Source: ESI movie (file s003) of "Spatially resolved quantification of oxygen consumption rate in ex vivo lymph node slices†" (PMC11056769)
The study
The authors lay 300 µm slices of lymph node from naïve C57BL/6 mice on an oxygen-sensing film in a sealed, heated (37 °C) perfusion chamber, and image the film to measure oxygen use in different regions of the tissue.

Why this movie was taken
It most likely belongs to the time-lapse recordings of live slices. In that protocol the chamber is perfused for 5 min with PBS bubbled with 40% oxygen, flow is stopped at time 0, and images are taken every 5 s for 5 min. The file has no descriptive caption, so the exact slice and condition are inferred. Single merged panel, 5X objective. Magenta: B220-Alexa Fluor 647, a B cell marker that also labels sinuses more weakly; the B220-negative interior is treated as the T cell zone. Cyan: phosphorescence of the PdTFPP sensor film under the tissue, quenched by oxygen, so brighter means less oxygen. The printed clock runs from 00:00 to 05:00 (min:sec). Scale bar 200 µm.

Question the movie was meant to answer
Does local oxygen under the slice change over the recording and, if so, when and in which regions?

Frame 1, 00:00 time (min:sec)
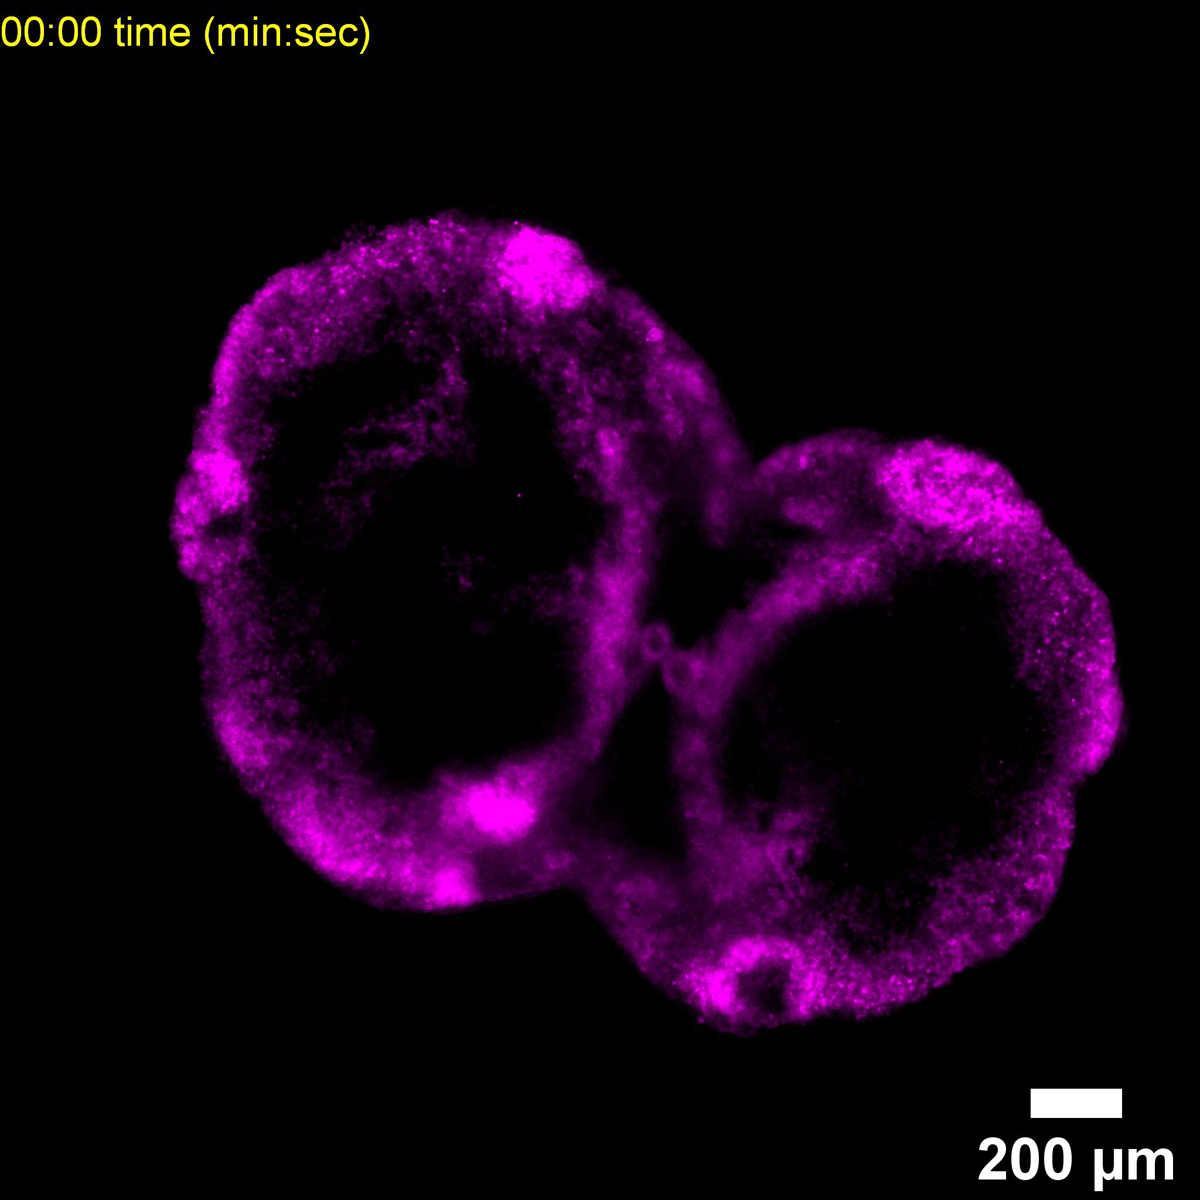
This live lymph node slice, cut through two joined lobes, still has its immune cells in their native compartments, but blood no longer supplies them. Oxygen must diffuse in from the surrounding medium, while lymphocytes and stromal cells consume it, mainly through mitochondrial respiration. B220 marks compact, bright B cell follicles along the outer cortex of both lobes, and a weaker band that follows the rim and the facing inner edges probably includes sinuses and scattered B cells. Each lobe encloses a large B220-negative interior, treated as the T cell zone; it is dark because its cells lack the marker, not because it is empty. Two small rings in the cleft between the lobes are probably vessels in cross-section, and one follicle-like cluster surrounds an unexplained B220-poor core.

The experiment stops the supply of oxygenated medium and asks how fast each region draws down the oxygen beneath it. Local oxygen should reflect cell density, respiration per cell and diffusion from neighbouring tissue and fluid. At time 0 no sensor phosphorescence is visible anywhere, consistent with oxygen from the presumed 40% perfusion still quenching the film. The slice is therefore oxygen-replete at the sensor, with no regional deficit above the display threshold, although its cells are presumably already respiring.

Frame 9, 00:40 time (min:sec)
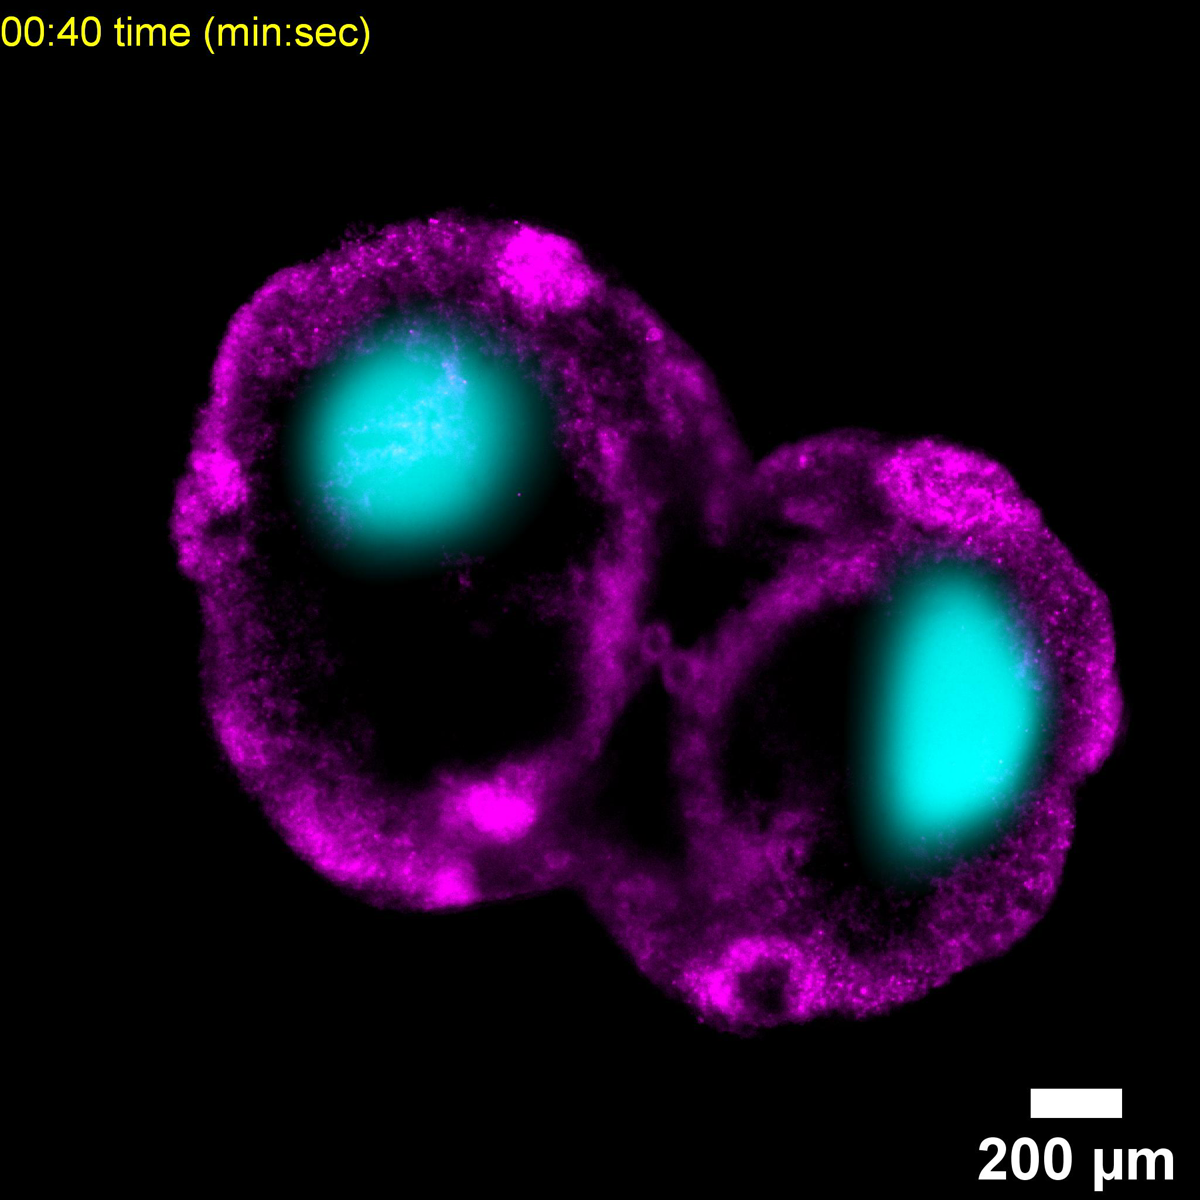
Respiring cells now draw oxygen down faster than diffusion can replace it, but only in one part of each lobe. Sensor phosphorescence first rises faintly at 0:10 in the smaller lobe, in the B220-negative interior just inside the outer cortex. The larger lobe follows at about 0:20–0:25, around its sparse B220-positive strands. By 0:40 both deficits span several hundred micrometres, while the bright follicles, most of the rim and much of each T cell zone remain below the display threshold.

With flow stopped, the fluid above is no longer renewed, and the film beneath sits at the end of a 300 µm diffusion path, so a delay of seconds is plausible. Fluid at the slice edge probably buffers the rim. However, both foci are off-centre, so edge distance alone does not explain them; denser or more active T cells, thicker tissue or closer film contact could contribute. Their growth probably reflects neighbouring tissue crossing the same oxygen threshold, rather than cells moving.

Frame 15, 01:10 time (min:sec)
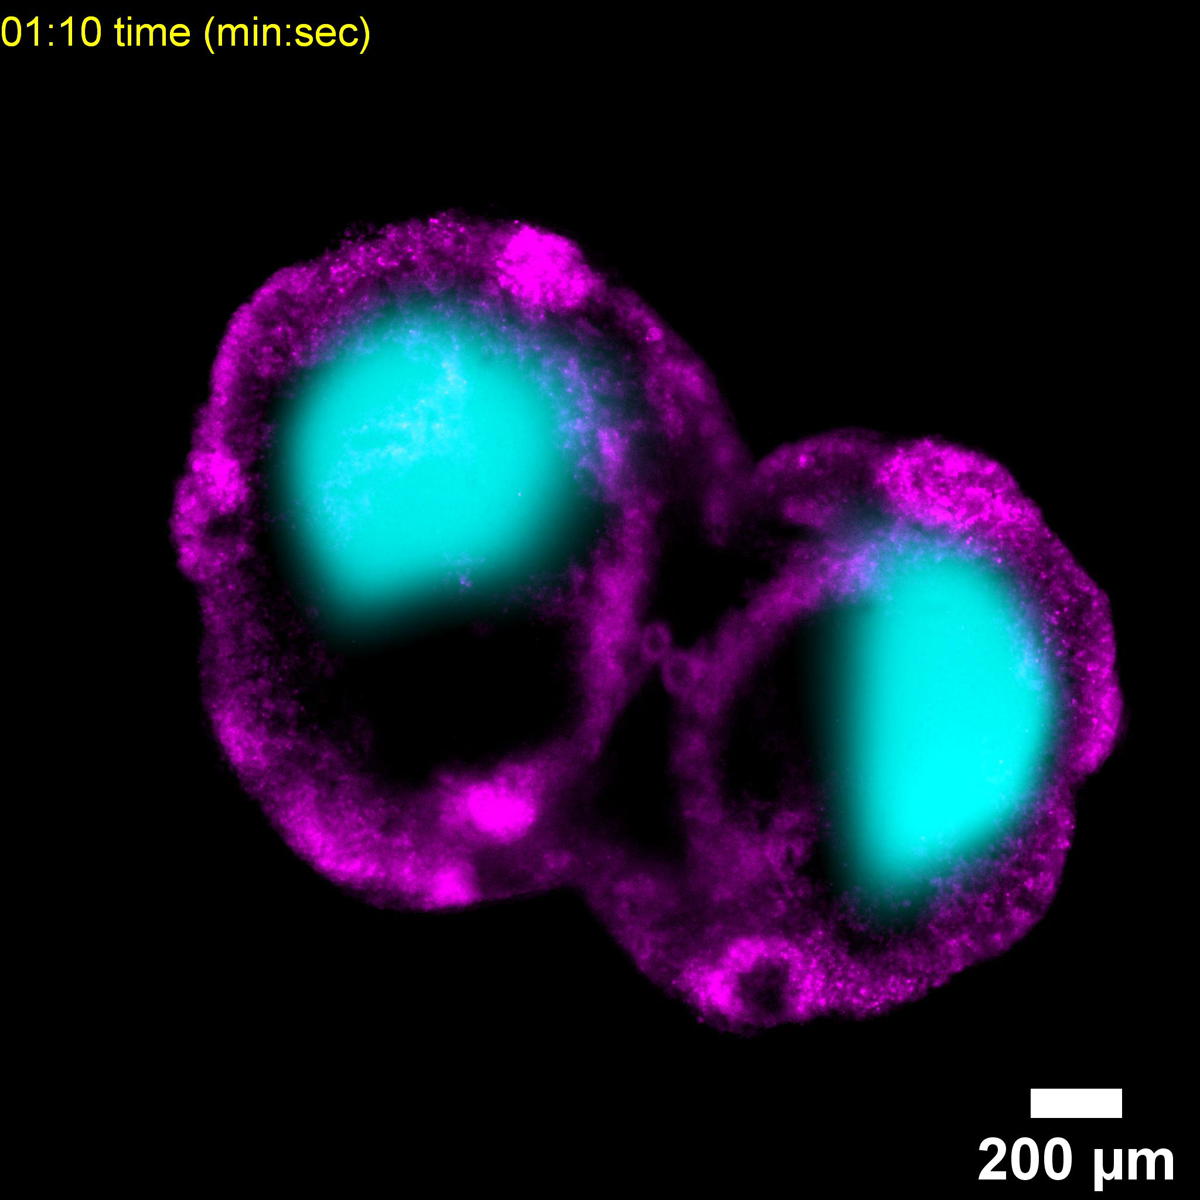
Oxygen consumption keeps outrunning resupply, and both deficits now extend beyond the B220-negative interior. They advance unevenly. Their sides nearest the outer rim move only about 30–60 µm, whereas the larger lobe's deficit gains roughly 140–250 µm toward its deeper interior and inner edge, and the smaller lobe's lengthens by more than 100 µm along the cortex, away from its follicle. From about 0:50–0:55, sensor phosphorescence also rises faintly under the B220-positive band on the larger lobe's inner edge, under the smaller lobe's band below its follicle, and then at that follicle's inner margin. B cell- or sinus-rich tissue is therefore not exempt. Its own respiration may contribute, but oxygen can diffuse on the order of a few hundred micrometres in 30 s, so the neighbouring sinks may also be draining it.

The B220 pattern stays fixed, which supports falling oxygen rather than cell movement. Each deficit keeps a fairly straight inner border that follows no B220 boundary, so this is not a uniform T cell-zone response; uneven thickness, cell density or film contact probably contributes. The first-depleted cores have already levelled off, in the larger lobe below the display's ceiling, so oxygen there has probably fallen close to zero, although the signal is uncalibrated.

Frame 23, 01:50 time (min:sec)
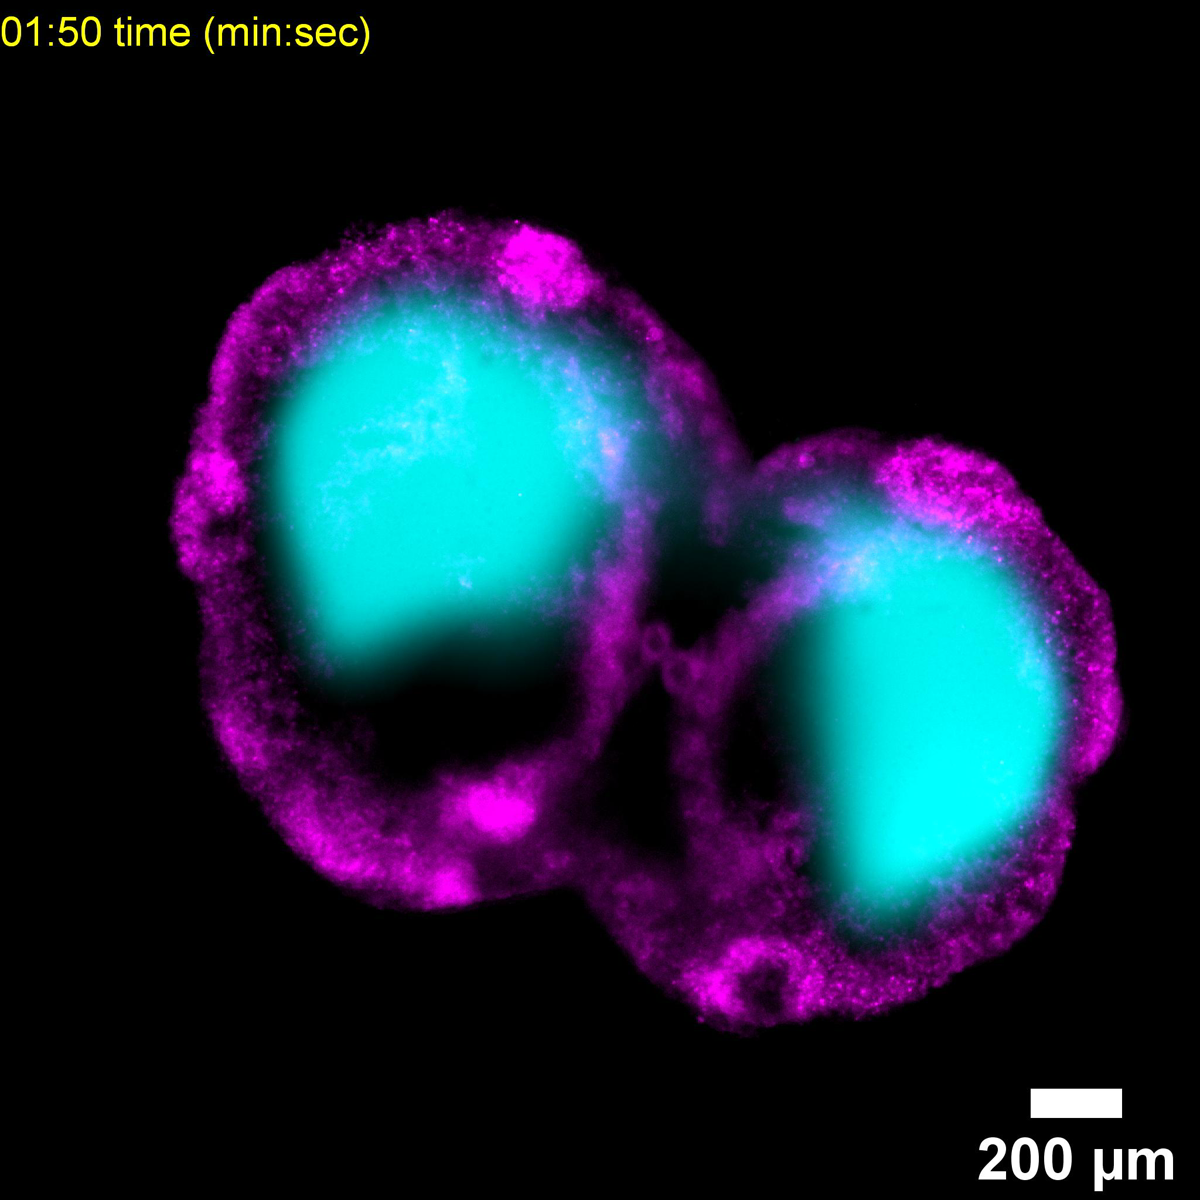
The slice's oxygen deficits now start to join through the tissue between the lobes, while their cortex-facing limits slow to about 15–35 µm over these 40 s along most of the rim. From about 1:25–1:30, faint sensor phosphorescence appears beyond the larger lobe's inner B220-positive band. By 1:45–1:50 it spans the upper, B220-poor cleft to the smaller lobe's deficit. With a respiring sink on each side, this bridge probably loses oxygen both ways, though resident cells may also consume some. Optical spread alone is unlikely, because dark interior closer to the bright cores stays dark.

The larger lobe's deficit gains roughly 100–150 µm toward its deeper interior and inner edge, bending its once-straight border, whereas the smaller lobe's inner border advances only about 60–70 µm. Along the outer cortex, diffusion from edge fluid probably comes closer to balancing consumption. Signal now lies under about the inner third of the smaller lobe's follicle, next to the deficit, while follicles farther from the deficits, the lower cleft with its rings and the remaining dark interiors stay below threshold. A B cell follicle can therefore lose oxygen too, and its distance from a sink seems to matter more than its B220 identity.

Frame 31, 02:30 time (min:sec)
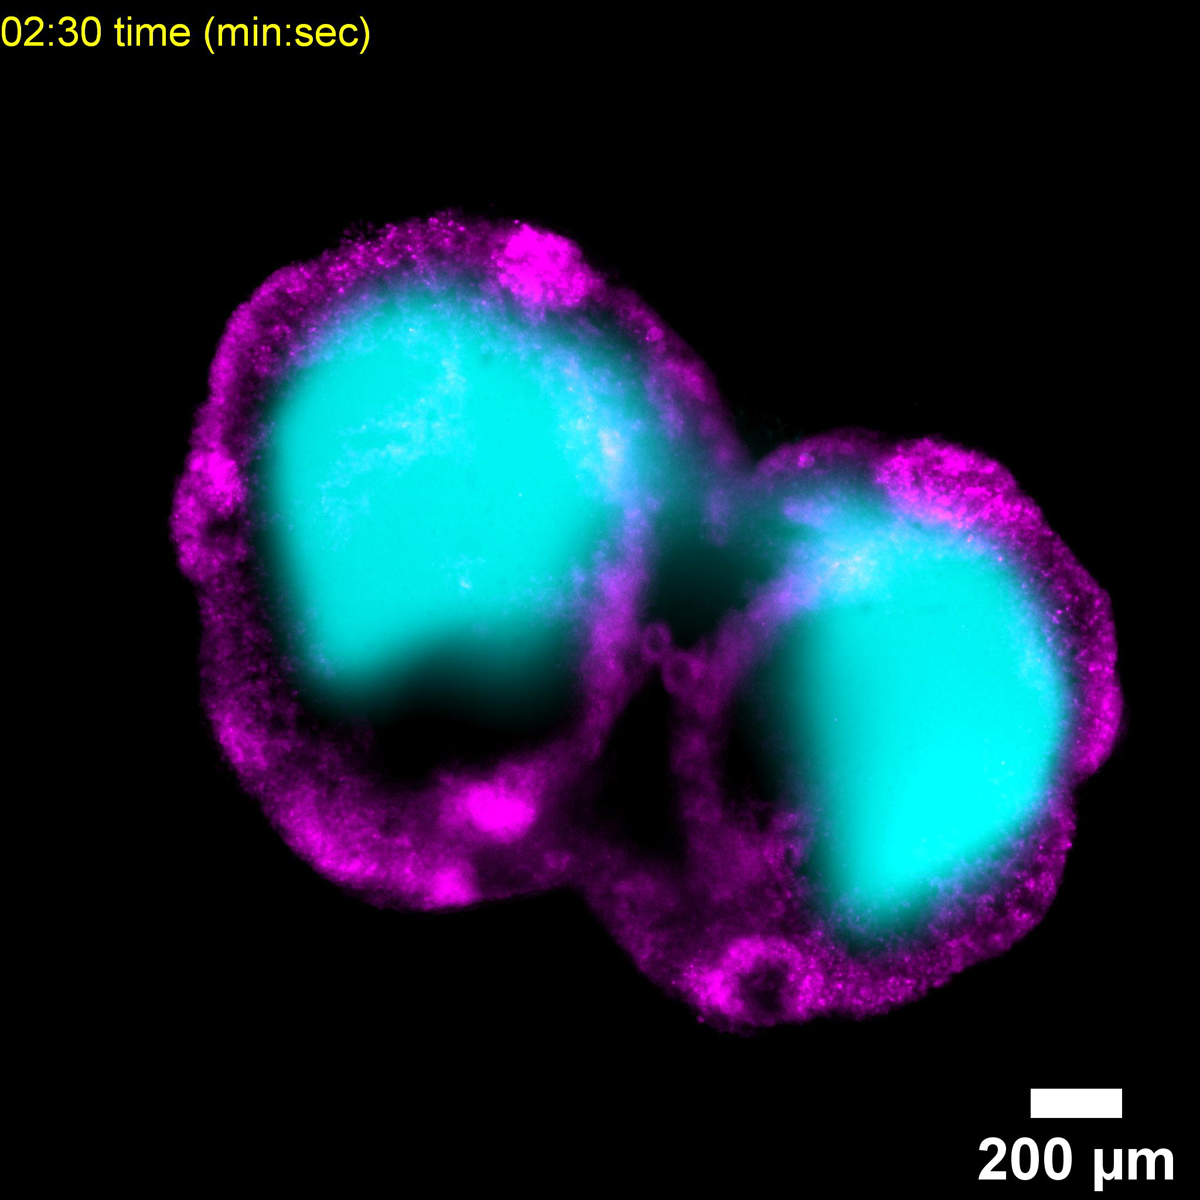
Oxygen depletion is still spreading, but more slowly, which suggests that diffusive resupply is catching up with respiration across more of the slice. The cortex-facing limits move only about 10–30 µm. The larger lobe's deficit advances about 55 µm into its deeper interior and up to 80–95 µm beside the inner B220-positive band, and the smaller lobe's inner border gains about 30–50 µm. As each front nears better-oxygenated tissue or fluid, steeper gradients probably bring oxygen in faster. In the cores the sensor signal has stopped rising, so cells there probably now respire only as fast as the little oxygen reaching them allows.

The bridge between the lobes more than doubles in brightness, and its lower limit advances more than 100 µm toward the paired rings, which supports continued oxygen loss in the cleft rather than a brief fluctuation. Its signal stays well below that in the lobes, so this tissue probably consumes less or retains better access to fluid. Almost half of the smaller lobe's follicle now lies over detectable signal, and the inner quarter of the larger lobe's follicle nearest its deficit does so faintly. Follicles on the far side and the deepest dark interiors remain below threshold, so B220 identity still does not predict depletion.

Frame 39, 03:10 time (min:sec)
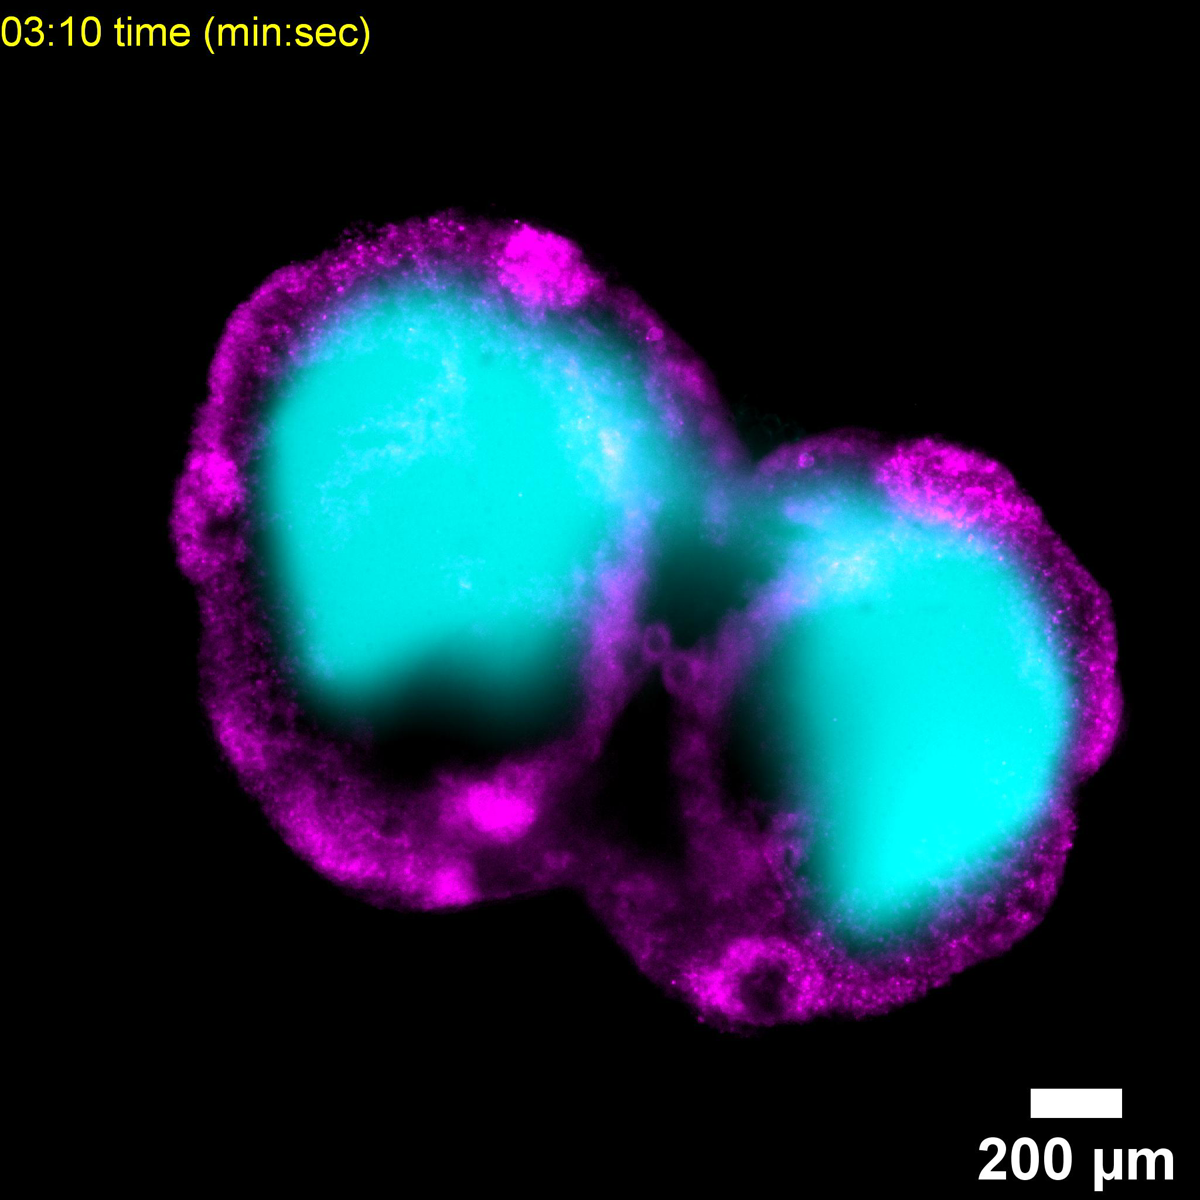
The slice's deficits keep growing at a falling rate, so respiration still outpaces diffusive resupply along their inner borders. Over these 40 s, the larger lobe's deficit gains about 30–55 µm toward its deeper interior, most of it beside the inner B220-positive band. The smaller lobe's inner border advances about 20–40 µm, and the cortex-facing limits move only about 10–20 µm.

Sensor phosphorescence fades over roughly 100 µm or more at these inner borders, which fits a diffusion gradient: oxygen from better-supplied tissue is probably consumed as it flows into the depleted region. The creep suggests that this neighbouring reserve is itself still being drained. The bridge between the lobes brightens by about half, and its faint lower limit reaches the paired rings. In the outer notch where the lobes meet, a very faint signal now outlines a cluster of B220-negative round bodies about 30–50 µm across. They are probably fat cells left on the node's surface. Falling oxygen around them could light them, but so could film light from the neighbouring deficits refracted at their edges.

Signal lies under about half of the smaller lobe's follicle and a third of the larger lobe's nearest one, whereas the follicles on the far side and the lower cleft stay below threshold.

